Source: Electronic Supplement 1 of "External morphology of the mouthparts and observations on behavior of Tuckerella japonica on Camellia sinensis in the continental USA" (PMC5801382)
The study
The authors collected tea stems with split bark at a plantation in South Carolina, USA, examined the mites' mouthparts by electron microscopy, and observed live mites feeding, laying eggs and meeting other mites.

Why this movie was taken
It records an adult female, according to the caption during oviposition. Specimens were filmed in situ with a Hirox KH-7700 digital microscope. Colors are natural, with no stain or fluorescent marker. It is a single view between black side bars. The female carries ornate dorsal setae and long caudal setae (filaments); the paper describes the eggs as red and ribbed. A smaller orange body beside her in the supplied frames is unlabeled; its identity is unsure. A second supplement also shows an ovipositing female, with an immature mite nearby, so a file swap cannot be excluded. Videos were recorded at 15 frames per s; playback speed, elapsed time and scale are not given.

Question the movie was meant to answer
What do the female's body and appendages do during egg laying?

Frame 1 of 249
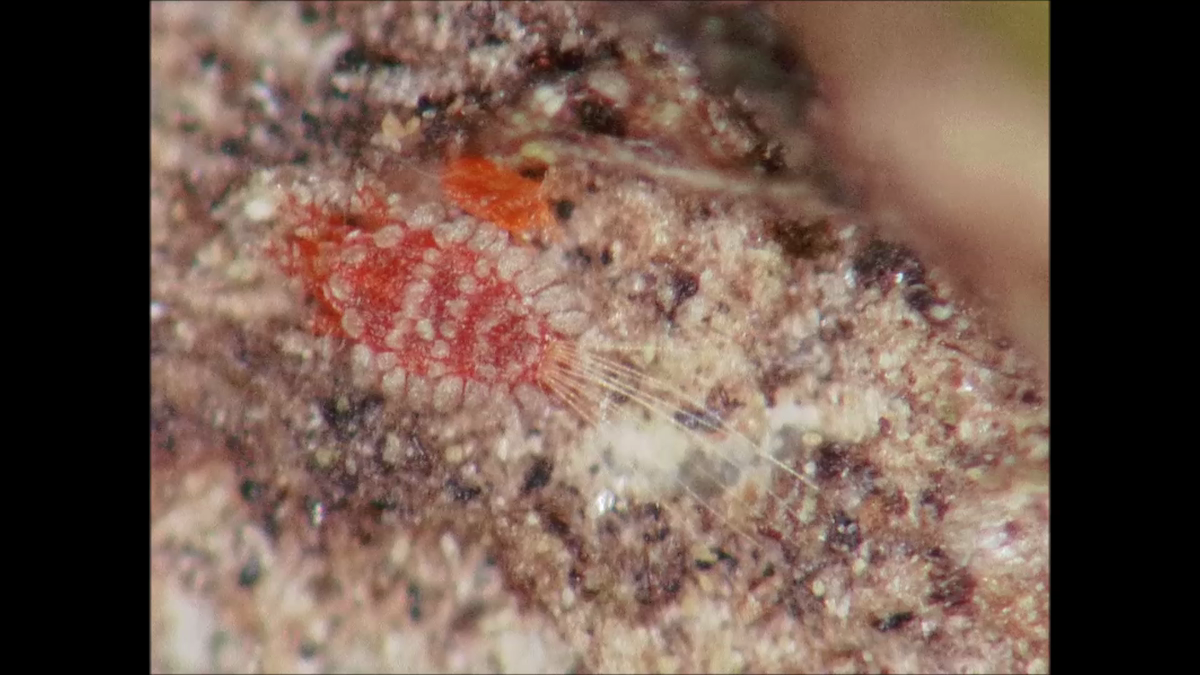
The system is an adult female peacock mite, *Tuckerella japonica*, on the split bark of a tea stem, probably paused partway through laying an egg. Her pale, leaf-like setae fringe the body and stud the back, while long filamentous setae trail from the tail end. In other work, this species pushes fine stylets into the stem cortex and feeds on cells predigested by saliva (PMC5727145), and peacock mites tuck eggs into crevices (PMC9146881). Her red body probably owes its hue to carotenoids, as in red spider mites (PMC10607543).

In related mites, the egg leaves through a genital opening on the underside near the rear. Muscles squeezing the fluid-filled body probably supply the push, while the legs brace it. The movie asks how body, legs and setae act together in this task, but her back hides the opening, so expulsion must be inferred.

For now she lies flat, with the caudal filaments gathered into a fan behind her. A dull reddish patch shows between the lower filament bases, just beyond her body outline. In the study's other movie, of the same bark, a red, ribbed egg lies with its end exactly here and a female walks off it, so this patch is probably the end of an egg already partly out. One frame cannot show whether she is straining or resting. The smaller orange body beside her flank could be an immature mite or another animal; its position alone does not make it her egg.

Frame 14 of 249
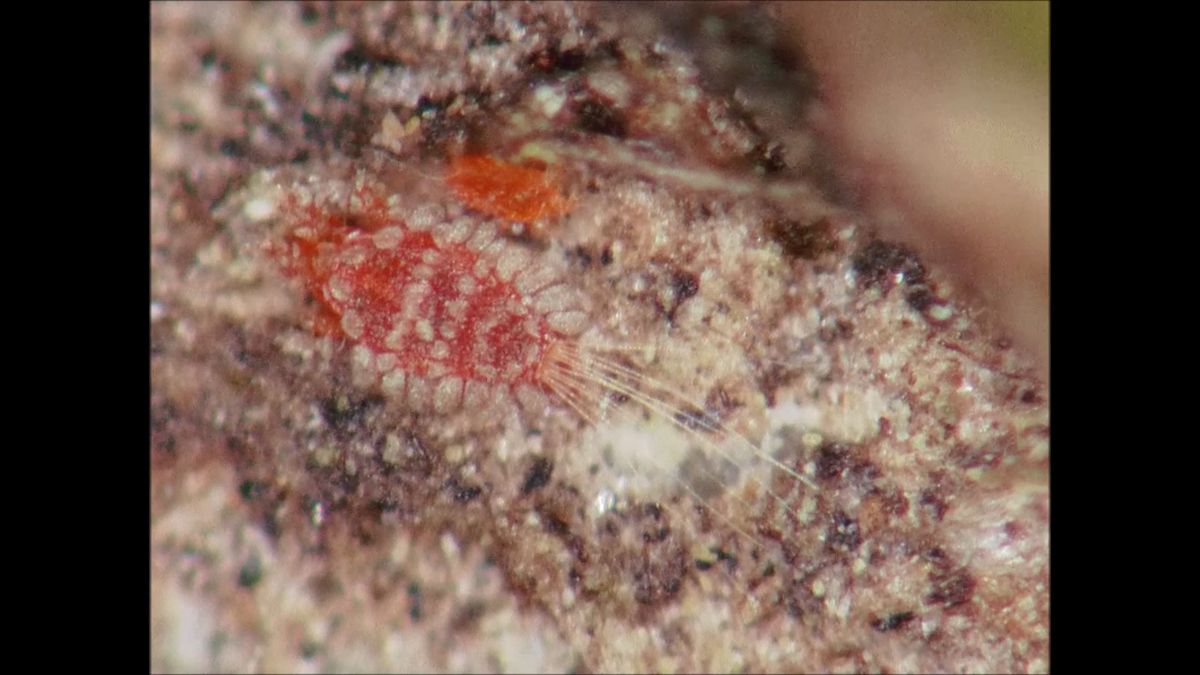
The small neighbour is a live, walking animal, which rules out the egg option from the first note. It pivots beside the female's flank, and its end nearest her rear swings away from her and advances along the bark, uncovering a pale grain between the two. Fine leg-like projections at that leading end change position as it turns, while faint threads trail from the opposite end. It is therefore probably a small mite walking head-first, perhaps an immature *Tuckerella*, with legs stepping in turn to pivot the body.

The female barely responds. Her body keeps its place, and her caudal filaments stay in the same narrow fan, with no whip at a neighbour almost touching her marginal setae. She may not register this contact as a threat, or the mite may be beside her flank rather than within the filaments' reach. The reddish patch under her filaments, probably the end of her egg, does not advance, so her stillness would suit a pause with the egg partly out, or slow pushing that cannot be seen from above.

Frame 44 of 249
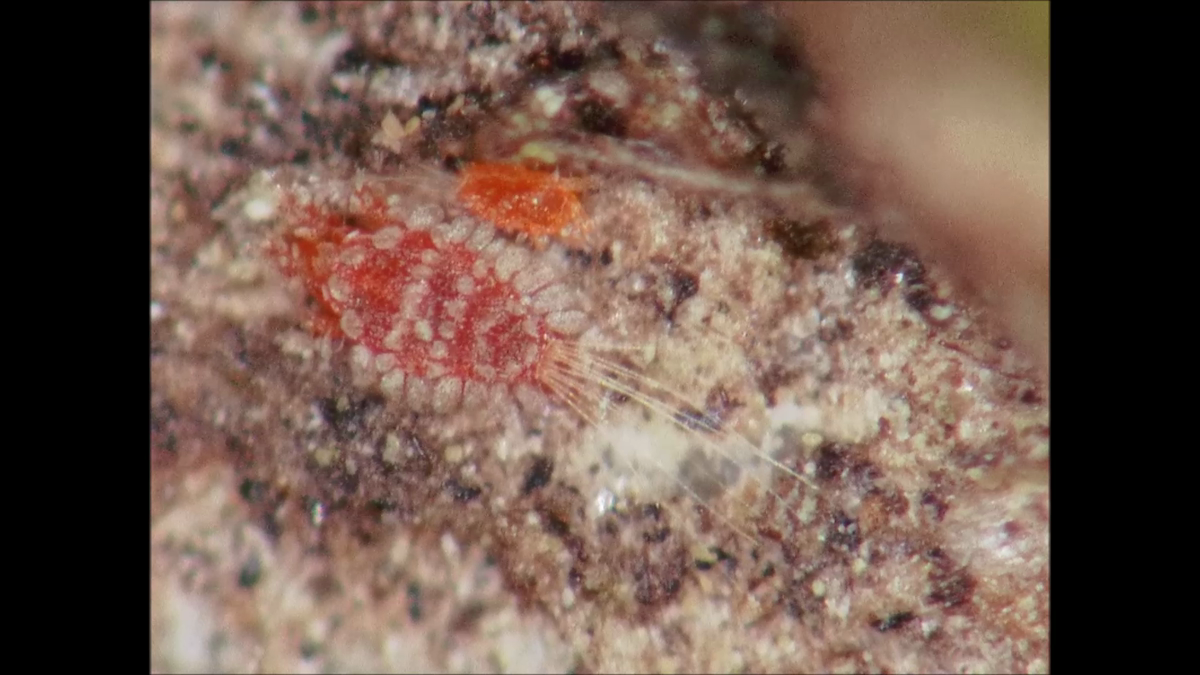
The small mite creeps on along the female's flank toward her rear, gaining a little over a tenth of its own body length. Its leading legs shift and reach forward while the body follows gradually, which suggests short, careful steps over rough bark, perhaps with the front legs and palps testing the surface by touch and chemistry. It also comes into sharper focus, probably because it is changing height on the bark, so its apparent growth in detail is not growth of the animal.

Several long, pale threads now show more clearly behind its trailing end, where a dark pit in the bark is being uncovered, and small pale points line its margin. These resemble caudal filaments and marginal setae, strengthening the case for an immature *Tuckerella*, though not proving it.

The female again holds her body and filament fan in place as the neighbour skirts her marginal setae. Her continued tolerance suggests that proximity alone does not trigger the whip. She shows no visible straining, and the probable egg end beneath her filaments stays where it was.

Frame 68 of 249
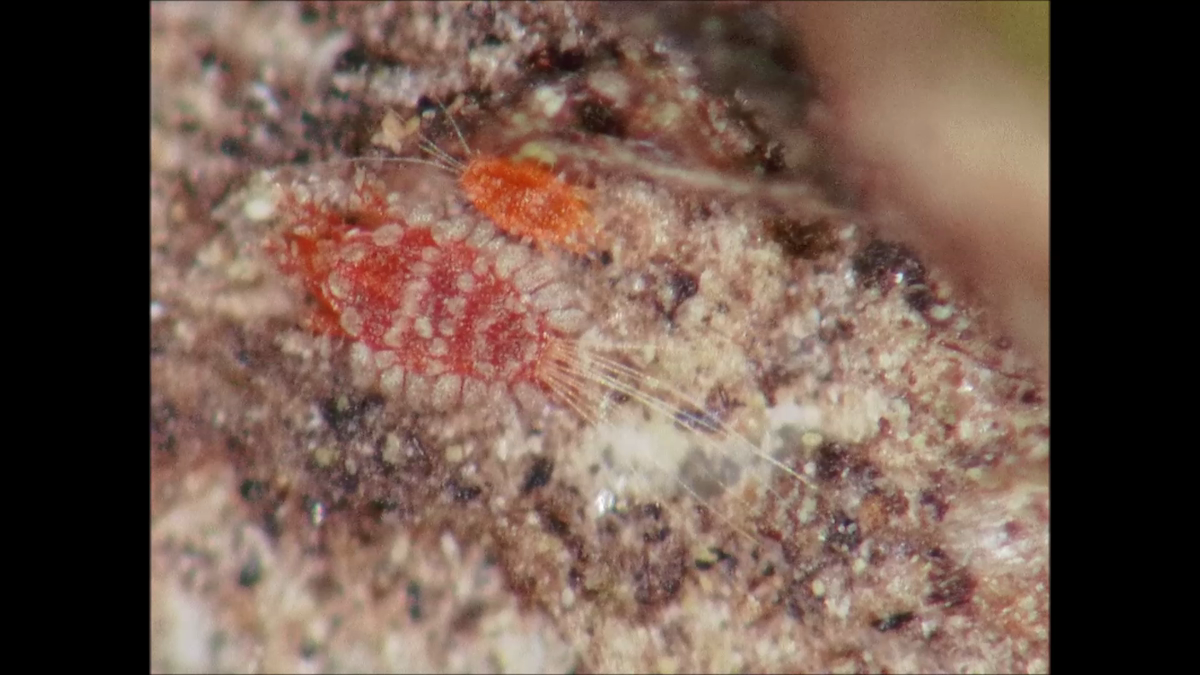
The small mite turns in place rather than walking on, and its tail end swings away from the female while its leading end dips toward the bark beside her marginal setae. Its outline changes from blocky to a longer oval, so the body is probably also rolling or levelling as the legs on each side step unequally.

With the turn, its caudal filaments come clearly into view: at least four or five long threads, one bowed back toward the female's front end, a few bundled, and one standing apart at a steep angle. They emerge gradually, so this is a slow repositioning or spreading, not a whip. The tail may be lifting, with muscles shifting the cuticle at the filament bases, but the body's turn alone could reveal much of this. Such filaments make an immature *Tuckerella* the most likely identity.

The female's body and filament fan stay put, and the probable egg end under the fan does not move. If she is still laying, no progress shows from above.

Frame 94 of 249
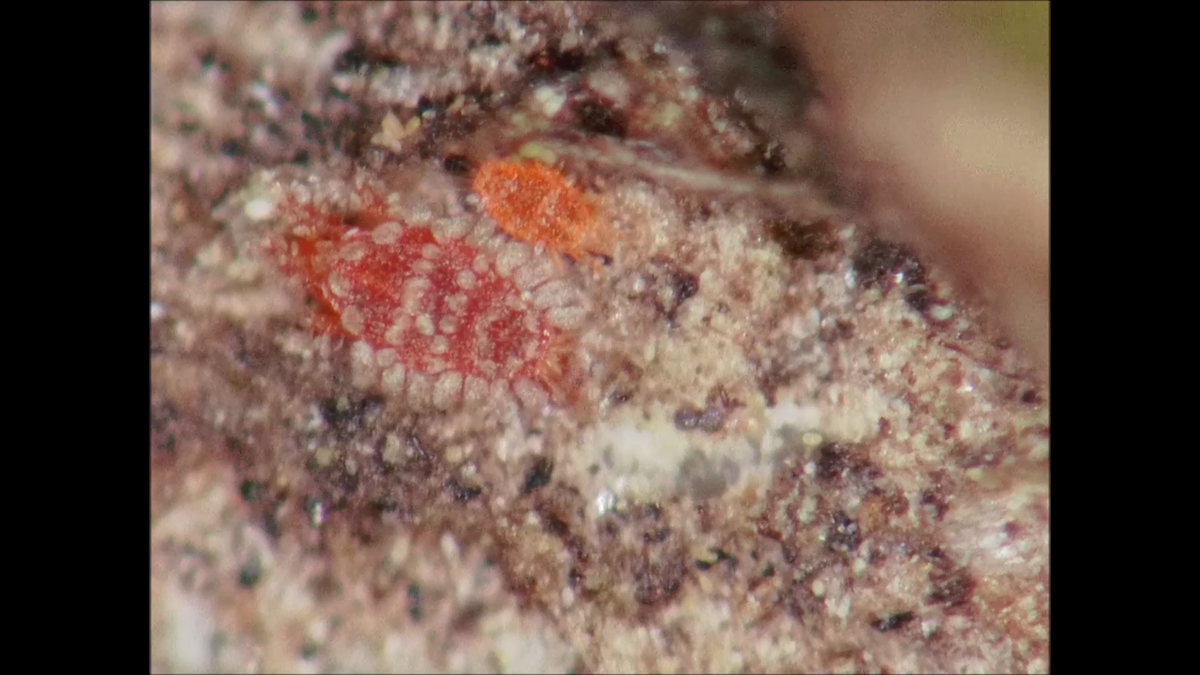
The immature and the female flick their tails one after the other, and the immature moves first. It has been edging farther along her flank, to within reach of the setae near her rear. At frame 92 its filaments suddenly fade while hers still lie in their resting fan; at frame 94 they are gone and hers have left the fan too, leaving short, tawny bases at her rear. Each picture is stored about twice, so this lead is one exposure, roughly a fifteenth of a second at the recording rate, and the two flicks are close to simultaneous. Her muscles probably rock the cuticle around the filament bases, perhaps aided by fluid pressure, and so swing all the filaments forward together.

Her earlier tolerance therefore had a limit, perhaps a touch on a seta or the neighbour's own flick, though no contact is visible. The dark spot now clear behind the immature is a bark pit it has walked off.

The reddish patch beside her filament bases is now unveiled. It has the place and look of the ribbed egg's end in the study's other movie of this bark, so she is probably flicking with an egg partly laid.

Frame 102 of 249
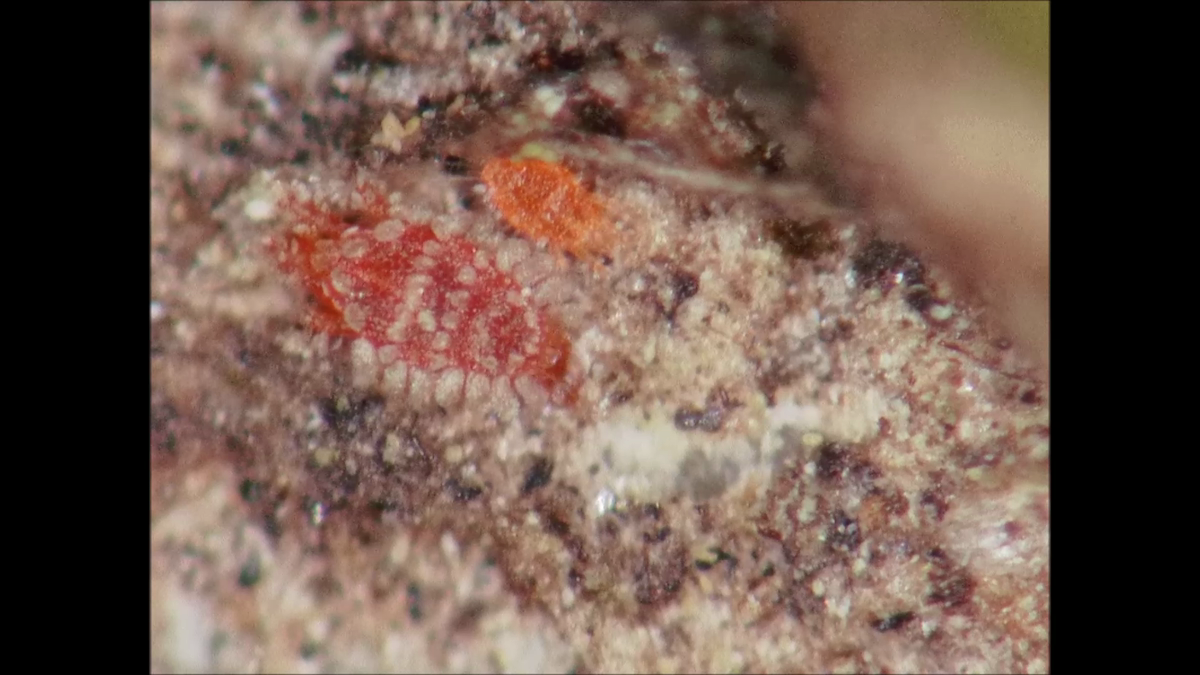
The female is swinging her caudal filaments repeatedly and quickly. They are raised to foreshortened bases at frame 94, lie back in a fan near the resting one at 96, and are up again at 98, so a full stroke fits within two or three exposures. This rapid reversal strengthens the whip interpretation. The filaments swing together, so muscles probably rock the cuticle that carries their bases while the legs anchor her. Her trunk also starts to creep toward the neighbour, by about 1% of her body length.

At the end even the bases disappear, tipped forward over her back, and a smooth, glossy, dark red rear is bared within one exposure. It is continuous with her outline, so her own tail or genital tissue is likelier than the egg. Just below it, separate from it, sits the paler, faintly ribbed end of the probable egg, unmoved on the bark.

The immature takes part. Its filaments stay out of view at 94 and 96 and are back behind its tail by 98, so it too flicked once and lowered them. It does not retreat; it edges slightly farther toward her rear while turning, and no strike is visible.

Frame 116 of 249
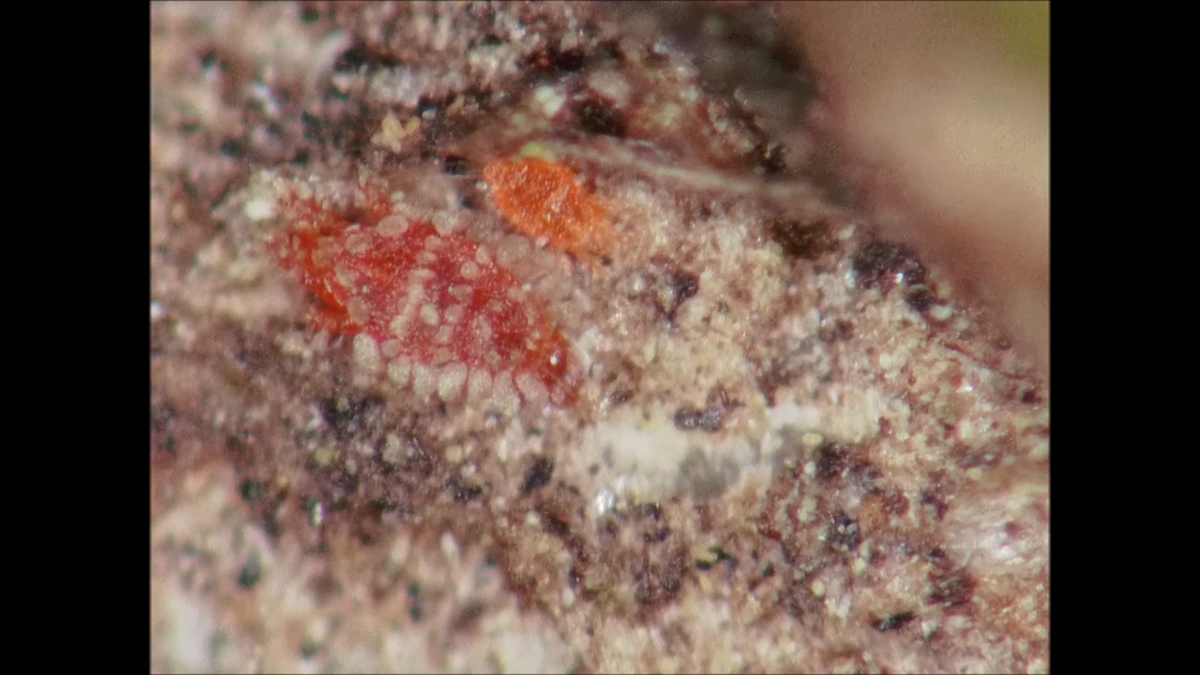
The female now holds her tail raised most of the time, with the filaments tipped forward out of view and the rear bared, and breaks this only with a brief beat: around frame 110 the filament bases fan out over the rear, and by the next exposure they have swung away again. Before and after that stroke, a convex, glossy red surface returns to the same place. Muscles are probably rocking the whole tail end, filament bases included.

Her trunk is not still. It shifts steadily toward the immature, about 3% of her body length since the flicking began, as the marginal setae on that side dim and the opposite row stands out. She is probably leaning and rolling toward it on gripping legs.

The egg end below the glossy surface keeps its place while her body moves over it, so the egg is probably already resting on, or stuck to, the bark. A raised tail would free the genital region from it, but leaning toward the neighbour also fits defence, and she may be doing both. The glossy bulge is smooth, unlike the ribbed egg, and does not steadily enlarge, so it is more likely her own tissue and active expulsion is not established. The immature's filaments stay lowered behind it.

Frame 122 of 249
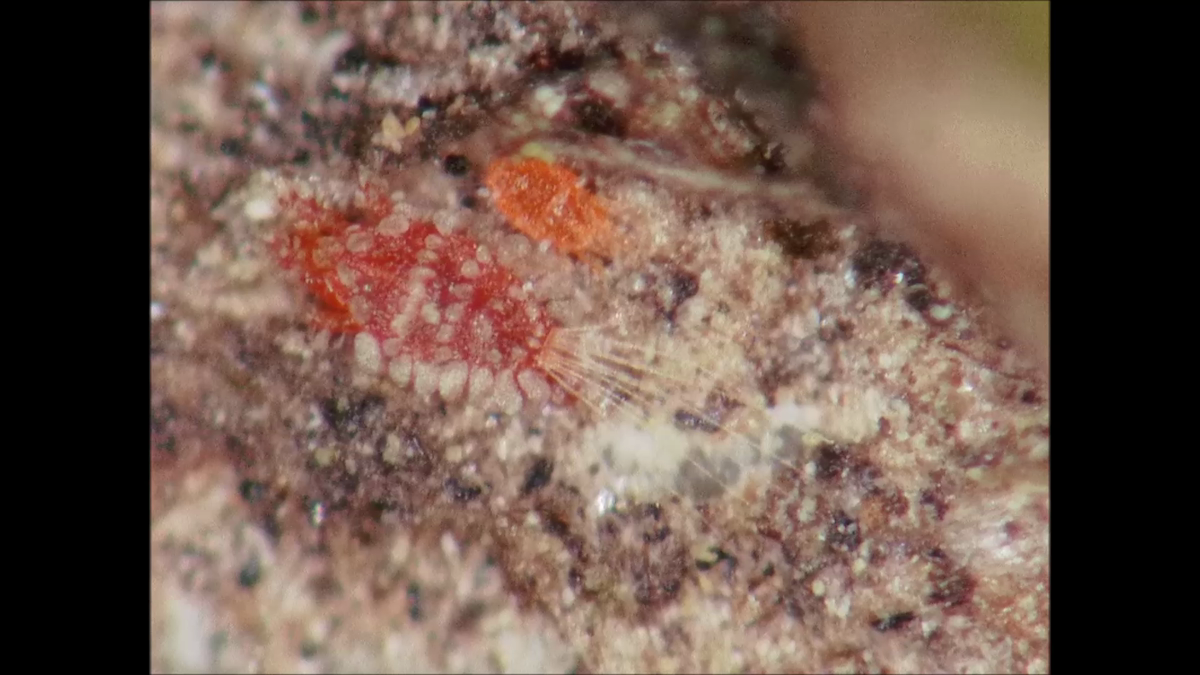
The female ends the raised-tail hold with a quick lowering: the filaments swing down behind her within one exposure, around frame 120, then settle as more of their length comes into view. They splay from a short, pale orange plate at the tail tip, and the long ones stand farther apart than at rest. Their shared base supports muscles rocking that plate as a unit, while the spread probably reflects bending of the cuticle between the sockets.

The glossy bulge persists until just before the drop, then disappears as the plate comes down. This favours cuticle or soft tissue normally hidden by the plate. The egg end stays exposed beyond the lowest filaments, a pale ribbed band with a red tip, in the same spot on the bark, so the stroke neither pushed out more egg nor dragged it.

Her trunk continues its slow lean toward the immature. The immature keeps its place but not its tail posture: its threads vanish at 118, lie across the bark pit again at 120, and are gone at 122. It is probably flicking its own filaments as she lowers hers, so a second exchange is under way without visible contact.

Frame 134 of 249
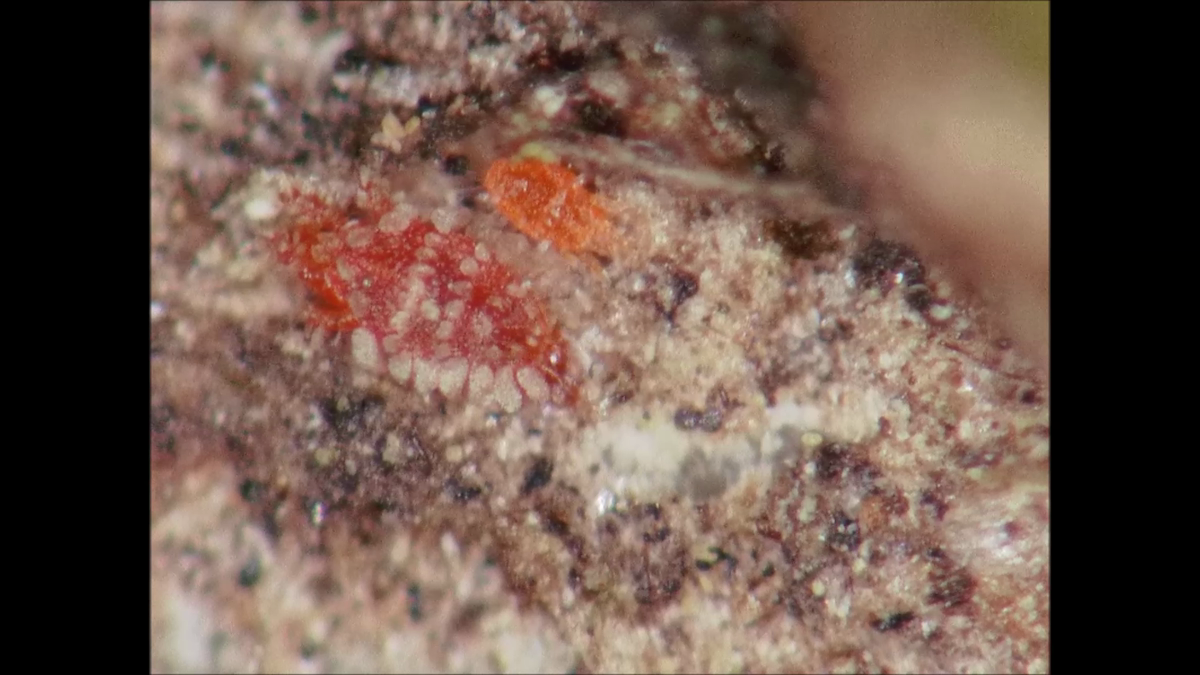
The female pauses with her filaments spread and lowered, then resumes rapid beating. The fan stays nearly still through frame 126, tips out of view by 128, is down again at 130, foreshortens to stubs at 132 and is gone at 134. The stubs at 132 catch the tail plate partway through its upswing, still carrying all the filaments together, as expected if muscles rock it like a hinged flap. Each of these states is a single exposure, so faster beats could be missed.

Each lift bares the same reddish rear, glossy at 134, and each lowering covers it again. This repeatable exposure strengthens the reading of attached tissue under the plate. The egg end below it stays put while her trunk leans farther toward the neighbour.

The immature alternates too. Its threads are absent at 124, spread across the dark bark pit at 126, partly gone at 128 and nearly all gone from 130 on. It is probably flicking repeatedly, so the two mites are trading tail strokes, though not in strict turn. It does not retreat, and no strike is visible. Defence explains this beating better than laying alone, while she keeps her place over the egg.

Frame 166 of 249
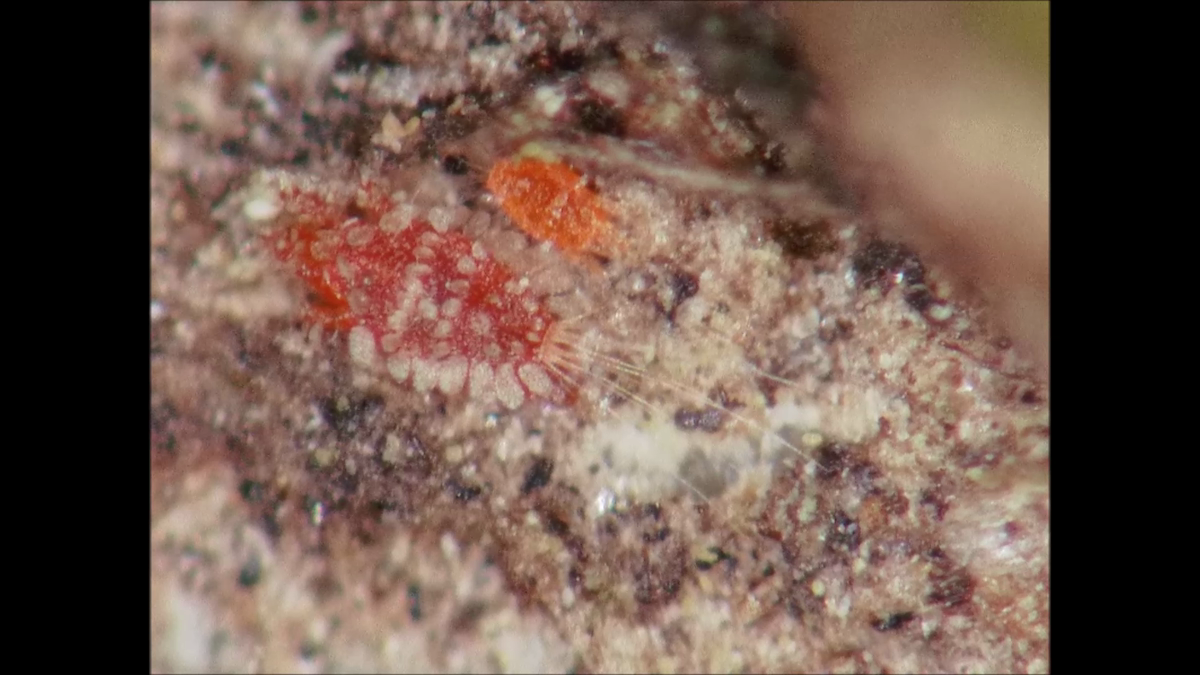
The female keeps working her tail plate through most of this interval, then lowers it and holds it down. The glossy rear is bare at frames 134, 140-144 and 152-156, while around 138 and 146-150 the pale plate partly covers it, so she is probably rocking the plate through a partial stroke around a raised position. By 158 the filaments swing back, and by 160 they are down and stay so.

Her lean toward the neighbour peaks near frame 144, at about 6% of her body length since the bout began, then stops growing. The egg end does not follow it: it stays on the same bark with no more of it exposed. The egg is therefore probably fixed to the bark, and this bout does not visibly deliver it further.

The immature probably flips its filaments fully forward: at frame 136, with none behind its tail, one thin thread lies lengthwise across its own back. They are behind it again from 146 and remain there while she beats on for about half a second more. So it stops first, still without retreating or visibly being struck, and she lowers her tail soon after its own flicking ends.

